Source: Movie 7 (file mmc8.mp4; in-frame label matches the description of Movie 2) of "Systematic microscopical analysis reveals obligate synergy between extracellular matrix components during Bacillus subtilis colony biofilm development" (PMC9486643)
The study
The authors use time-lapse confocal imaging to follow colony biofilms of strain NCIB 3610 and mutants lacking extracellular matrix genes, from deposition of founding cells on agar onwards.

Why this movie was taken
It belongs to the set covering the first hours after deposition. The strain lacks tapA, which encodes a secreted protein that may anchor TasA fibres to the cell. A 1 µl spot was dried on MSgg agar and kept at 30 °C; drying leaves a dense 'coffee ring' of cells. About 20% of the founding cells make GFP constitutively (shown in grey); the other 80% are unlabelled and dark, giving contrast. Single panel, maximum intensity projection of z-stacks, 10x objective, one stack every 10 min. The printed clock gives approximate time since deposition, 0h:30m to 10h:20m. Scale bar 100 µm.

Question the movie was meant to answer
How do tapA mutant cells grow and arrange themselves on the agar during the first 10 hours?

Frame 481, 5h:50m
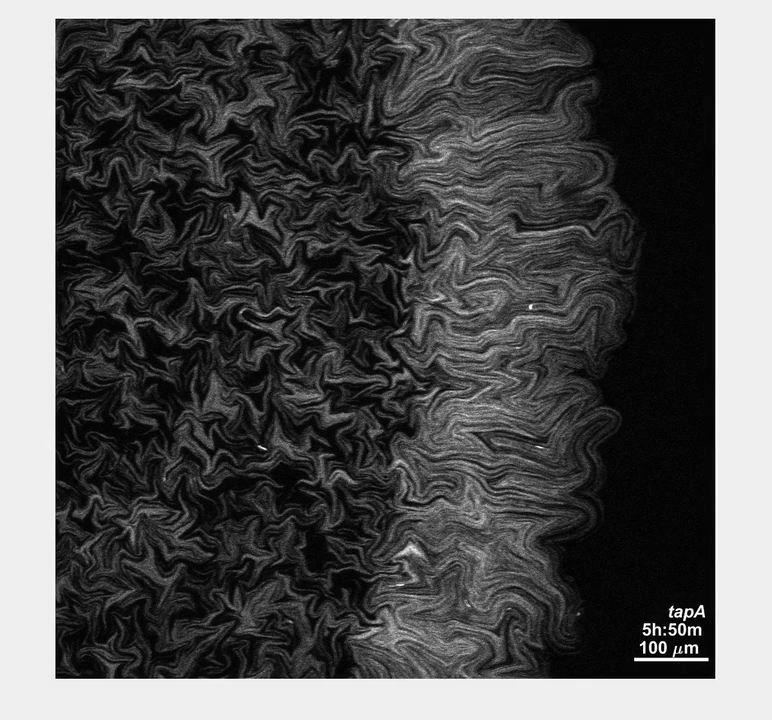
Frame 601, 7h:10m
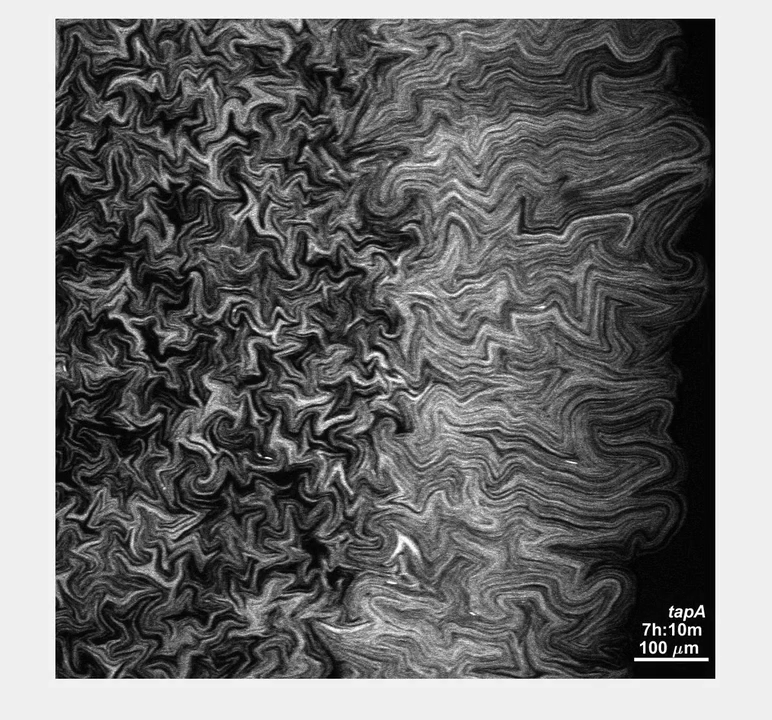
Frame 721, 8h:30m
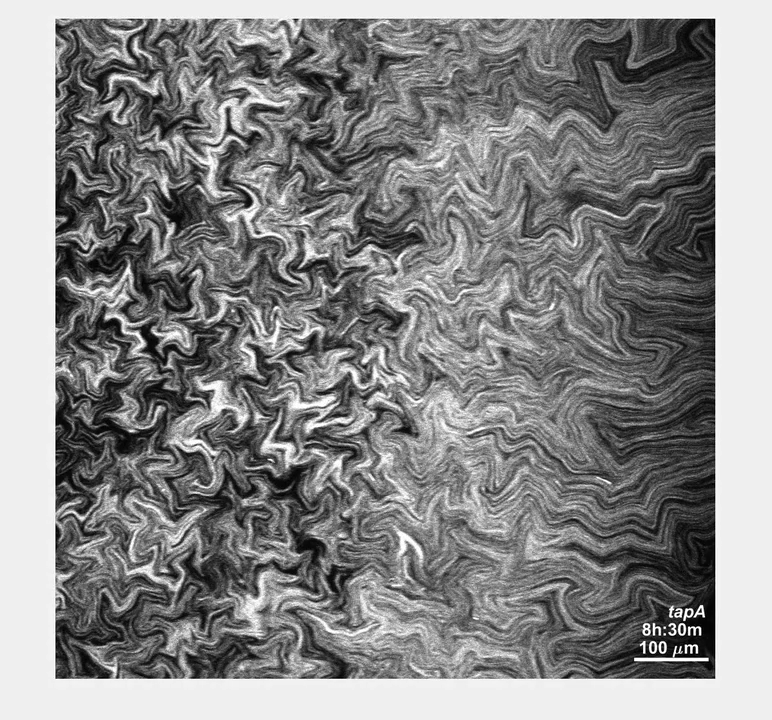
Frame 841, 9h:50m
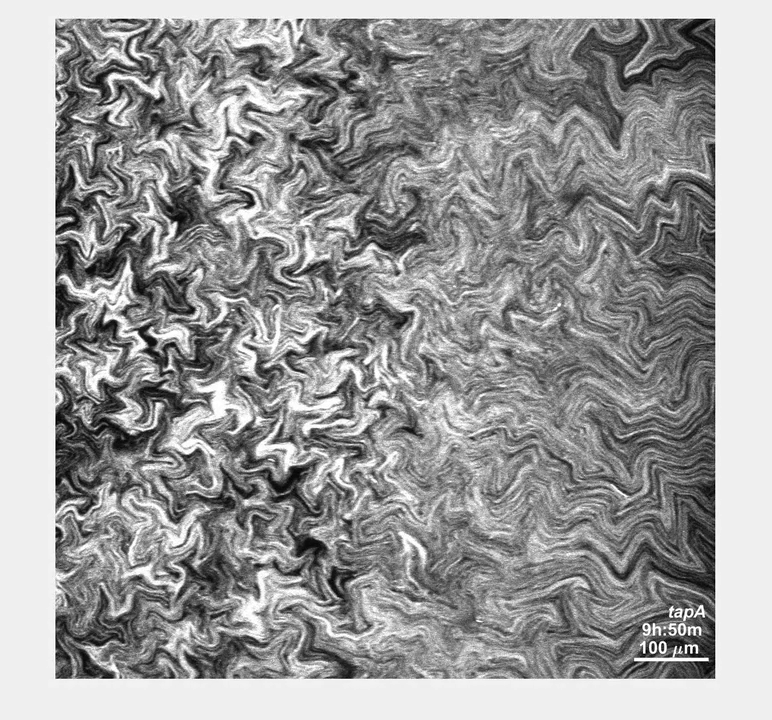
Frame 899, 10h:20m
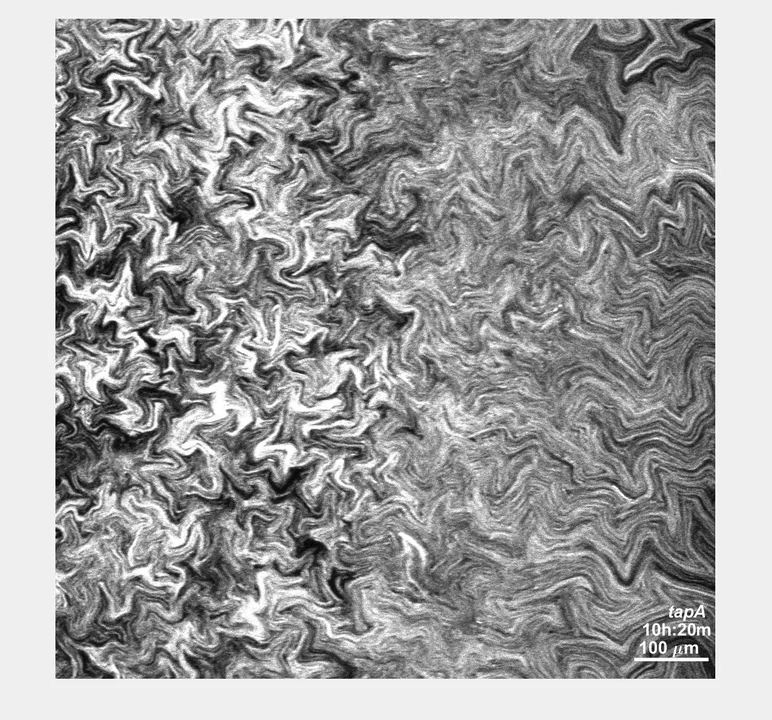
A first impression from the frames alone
Interior brightens strongly but keeps a crisp, frozen lineage pattern, while the ring blurs and its inner part levels off. Seen: from about 6h:20m the interior folds barely move, yet their GFP climbs until the bundles are the brightest in the field, and bundle edges stay sharp to 10h:20m. Over the same period the inner and middle ring lose crisp strands and turn hazy and finely zigzagged, while inner-ring GFP levels off. Inference: if both regions thicken, they may do so differently. Interior clones could stack in register with their founders (clonal columns or walls), while ring layers slide or fold over one another so labelled and dark layers overlap. Founding density would then set lineage structure in height as well as in the plane. Alternatives: interior patches are coarser and so survive out-of-focus blur better, or GFP per cell rises more in the interior.

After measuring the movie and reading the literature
Colony centre looks crisper because it started starker
In four bacterial strains, the sparse centre of a growing colony brightens longer than its crowded rim and ends with a starker pattern of glowing families, but that contrast was already there hours earlier and fades in both places.

What cannot be settled comes first. These movies are low-aperture maximum projections, so nothing here shows how cells are stacked. My own first explanation, that the centre's coarser patches survive blur better, was tested and failed: starting feature size did not reliably predict how much contrast a tile kept, in 7 of 8 regressions.

A drying drop leaves few founders in its interior and a dense crowd in its rim. One founder in five glows, so family groups appear as light and dark patterns. The first reader saw the interior keep brightening, crisp and still, while the ring blurred and levelled off.

The brightness history is real. In 4 of 4 movies (tapA, wild type, sipW, epsH; one field each) the interior passes half its final glow later than the inner ring and rises more in the last hour. In tapA it goes from 45 to 142 grey levels between 6.3 and 10.3 h, while the ring stops near 149. The paper plots the interior rise for wild type (Fig. 2B).

The crispness needs correcting. The interior ends with more contrast in 4 of 4, but it had more at 6.3 h in 4 of 4, and it loses contrast in 4 of 4. Over that period it keeps a smaller share than the inner ring in 3 of 4. Nor is it frozen: in tapA the folds drift about 9 um, and after following that motion interior and inner ring remember their earlier pattern equally (r = 0.47).

Comparing at equal growth gives a mixed answer. Interior and mid ring keep equal shares of contrast, within 0.03, in 4 of 4. But the inner ring keeps less in 4 of 4, and its pattern persists less in 4 of 4. Among tiles of similar starting contrast, interior tiles keep more in 8 of 8 comparisons. Synthetic movies show that part of this is lost tracking in the ring, since perfectly amplified patterns also score lower there; regression to the mean also pushes this way. I cannot say that these remove the difference.

In those controls, fine interior strands behave like an added even glow, while patterns about 10 um across brighten in place. Cells stacked over their founders would do that, and so would more GFP per cell.

My reading, about 60% likely: the centre looks crisper late mainly because it started starker, and both regions fade. That sparse founders make separate family patches is known in this species (PMC9122948); that this caused the starting difference here is inferred. Different stacking in the two regions, about 25%, is neither shown nor excluded.

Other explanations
(Overlapping; several may contribute.)
1. Region-specific growth in height: in-register stacking inside, sliding or folding layers in the ring. About 25%. For: all the measurements listed as against above; interior ~10 um pattern brightens close to the multiplicative control in tapA, sipW and epsH. Against: mid ring retains CV as well as the interior in 4 of 4; equal-clock persistence is equal in tapA; inner-ring coarse register relative to its own controls is lower in tapA (0.66 of the pedestal-to-column range against 0.80) and sipW (0.41 against 0.72), equal in WT (0.62, 0.61) and reversed in epsH, where the control itself failed. Pure stacking would conserve CV; tapA interior keeps 0.61 against 0.79 in the column control.
2. Coarser patches survive blur better. About 15%. For: features larger in interior at 10.3 h in 4 of 4; coarse bands often keep more contrast than fine ones. Against: failed tile test.
3. GFP per cell rises more in the interior. About 15% as main cause. For: it is multiplicative too, so cannot be separated from stacking here. Against: it would conserve CV; darkest 20% of tapA interior points rise 9 to 96, brightest 96 to 190.
4. Clipping or display change, about 5%: cell-free field stable; clipping substantial only in tapA interior.
5. tapA-specific effect, about 3%: WT, sipW and epsH show it.

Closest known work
Nearest: PMC9122948 (passages opened). Same: in B. subtilis colony biofilms low founder density gives single-strain patches and high density gives mixing. Differs: whole-biofilm scale, 2D model, no interior against coffee ring within one spot, no time course of contrast.
PMC9748781 (passages opened): review; low inoculum density induces segregation, and the precise impact of the coffee ring on lineage distribution is called understudied.
PMC10444754 (passages opened): E. coli; coffee-ring deposition raises sector number and peripheral intermixing. Differs: species, sectors, plasmid transfer.
PMC6533293 (passages opened): chaining B. subtilis buckle, make multilayered domains and lift near -1/2 defects. Differs: no labelled/unlabelled founder mixture in the passages read.
PMC4184017 (title seen in a reference list, not opened): founder density and spatial pattern in B. subtilis.
Left as new: the interior against ring contrast and register measurements inside one spot, small and descriptive.

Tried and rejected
Patch size as the cause of late crispness: my first reading, dropped after the tile test. Clock-time comparison alone: unfair because the ring reaches half its plateau 1.3-2 h earlier, so a growth-matched window was added. Pixel slope near 1 as evidence against stacking: rejected, the column control gave 1.72 for a gain of 2.99, so tracking error dilutes slopes. Lower ring register taken at face value: rejected, the column control also scores lower in the inner ring in 4 of 4. Mid-ring register: not testable in WT, sipW and epsH because the synthetic controls failed there (coarse column r 0.38, 0.08, 0.35), and unreliable in tapA, where the real value exceeded the column control. tapA-specificity and display change rejected.

